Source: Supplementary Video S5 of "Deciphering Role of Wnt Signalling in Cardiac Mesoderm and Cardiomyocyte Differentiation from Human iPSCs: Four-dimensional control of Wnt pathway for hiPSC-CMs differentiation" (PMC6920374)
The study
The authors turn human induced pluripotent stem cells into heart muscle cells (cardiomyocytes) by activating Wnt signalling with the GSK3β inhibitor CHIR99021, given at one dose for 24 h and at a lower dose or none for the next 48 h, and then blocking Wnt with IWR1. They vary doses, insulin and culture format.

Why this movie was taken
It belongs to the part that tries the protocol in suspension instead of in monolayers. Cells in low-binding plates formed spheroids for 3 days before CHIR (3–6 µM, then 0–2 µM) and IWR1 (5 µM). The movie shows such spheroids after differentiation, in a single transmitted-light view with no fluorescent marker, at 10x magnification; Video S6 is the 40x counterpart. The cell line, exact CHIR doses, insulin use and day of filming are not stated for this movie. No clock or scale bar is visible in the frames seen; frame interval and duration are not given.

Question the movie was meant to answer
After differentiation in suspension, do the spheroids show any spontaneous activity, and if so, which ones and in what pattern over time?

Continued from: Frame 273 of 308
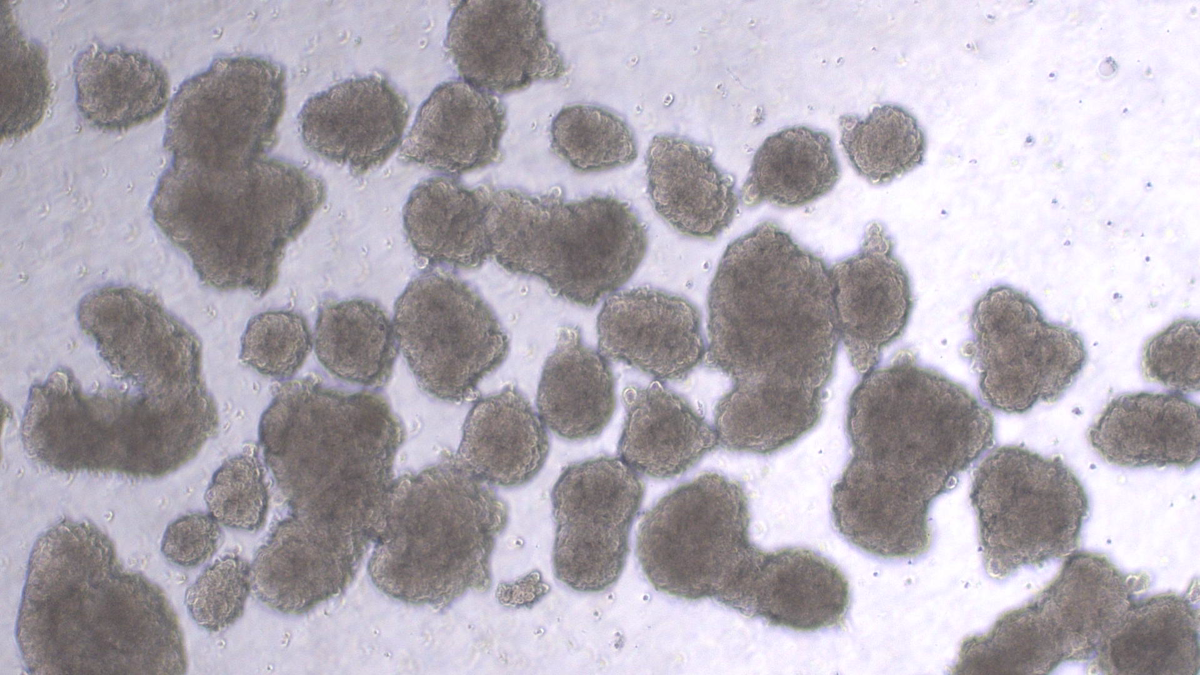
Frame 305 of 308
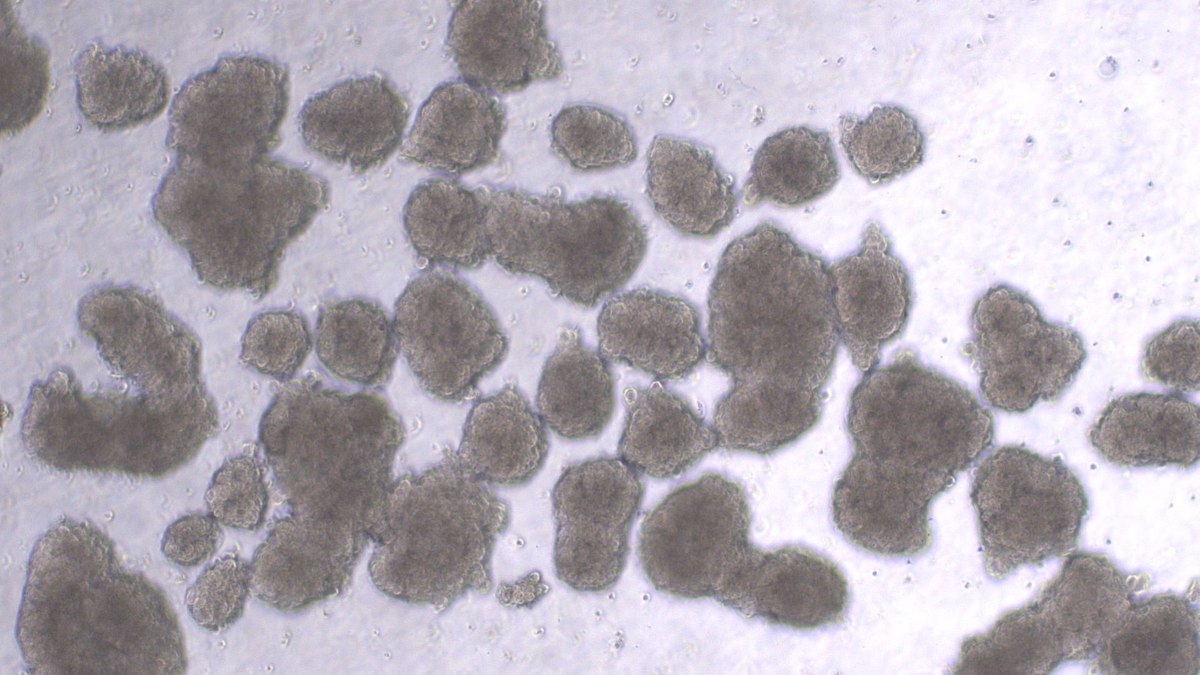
The curved aggregate contracts and relaxes completely within this interval. Its lower arm lifts and fills the notch from frame 274, stays up to about 288, and has sunk back by 296, with the upper tip drawing in and out again. Counting missing images, this onset falls about 80 camera frames after the last, so five successive intervals of about 80, 77, 82, 78 and 80 show a steady spontaneous rhythm from one connected group of cardiomyocytes.

The two-lobed aggregate relaxes too: its pointed lobe extends and its upper lobe swings back between about 281 and 297, completing its fourth beat. The central mass and its joined spheroids let go together from about 285. The tall fused body and its attached spheroid contract from about 292, some 196 camera frames after their last, the slowest clear rhythm here.

The elongated aggregate stays at rest. The oval spheroid contracts from about 296, and the dumbbell starts to shorten at the end. Most aggregates in view have now beaten repeatedly, each single body or touching group at its own period.

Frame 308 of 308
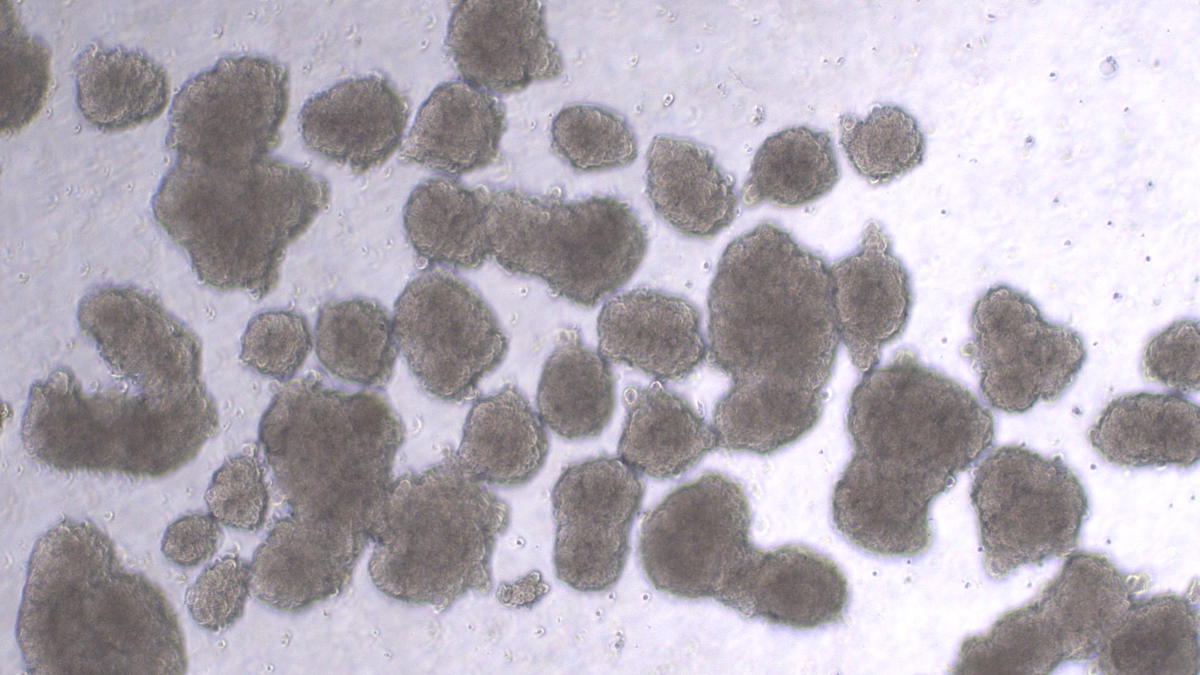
The dumbbell is the main mover in these last frames: its ends draw together toward a full contraction by about frame 307, roughly 95 camera frames after its previous onset. The tall fused body with its attached spheroid, and the oval spheroid, stay shortened, so the movie ends in the middle of several contractions.

The curved aggregate keeps its cleft open and the two-lobed body keeps its pointed lobe extended, as expected if their cardiomyocytes are between excitations with little cross-bridge tension. For the curved body this pause is no longer than its earlier ones, since less than half a period has passed since its last onset. The elongated aggregate is at its resting shape too.

The evidence therefore supports spontaneous beating in most of the aggregates, fused and single, with no rhythm common to all. Two compact, dark spheroids in the upper row show no repeated movement above the background; they may lack enough coupled cardiomyocytes or move too little to see. Calcium imaging or a troponin stain could tell these apart.

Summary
The culture holds aggregates of iPSC-derived cells steered toward heart muscle. In such cardiomyocytes generally, spontaneous depolarisation raises calcium, sarcomeres shorten, and gap junctions and cadherins spread excitation and force; calcium removal and elastic recoil then restore length.

Here most aggregates, fused and single, deform repeatedly in their own fixed pattern, with a quick shortening, a held phase and a return. The curved body is clearest. It is contracted at frame 1 and open by 9, and its lower arm then rises into the cleft from about frames 16, 51, 80, 146, 213 and 274, returning each time. The two-lobed body beats from about 12, 69, 144 and 264; the elongated body from 25, 72, 144 and 233, after a contraction under way at the start; the dumbbell from 9, 30, 73, 141, 227 and 302. The central mass and the spheroids in contact with it shorten together from 8, 35, 89, 189 and 267. All return to the same form, so these are reversible contractions of cohesive tissue.

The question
Yes: the spheroids beat spontaneously, and most bodies in view do so. Each unconnected body keeps its own rhythm. Images are missing from the file, mostly before frame 90, so beats there look brief and closely spaced. Counting the missing images from how camera noise changes between frames gives about 486 camera frames in all. On that approximate scale the curved body's intervals are 80, 77, 82, 78 and 80, and its shortened phase has nearly constant length. The elongated body beats about every 101 to 111 frames, the two-lobed body every 123 to 146, and the tall fused body with its attached spheroid about every 200. Without a known frame rate these cannot be turned into beats per minute. A few bodies, including two compact dark spheroids in the upper row, show no repeated movement, and small spheroids touching a beating body may be carried passively. No marker confirms cardiac identity.

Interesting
First, touching bodies share their timing and separate ones do not. The central mass and its neighbours keep step even though their common intervals vary from about 91 to 121 camera frames, whereas the curved body and an isolated oval spheroid start together and end nearly 30 frames apart, as periods of 80 and 85 predict. I am confident of the pattern. Gap junctions are the likely link, but mechanical pulling could also move a neighbour; calcium imaging with a gap-junction blocker would separate these.

Second, size does not set the rate here. In other work, larger spheroids of iPSC-derived cardiomyocytes beat more slowly, over 0.33 to 1.26 Hz [PMC12900431]. In this movie two of the larger bodies, the curved one and one below it, are among the fastest, about 80 and 75 camera frames. The number or excitability of pacemaking cells may matter more. Confidence is moderate; measuring rate, volume and troponin-positive fraction in the same bodies would test it.

Third, the curved body moves unevenly: its lower arm swings several times farther than its upper tip while the bend stays almost still. Cardiomyocytes may be concentrated in the lower arm, or force made throughout may act on a flexible hinge. I am sure of the location, unsure of the cause; calcium imaging followed by troponin staining of that body would tell.

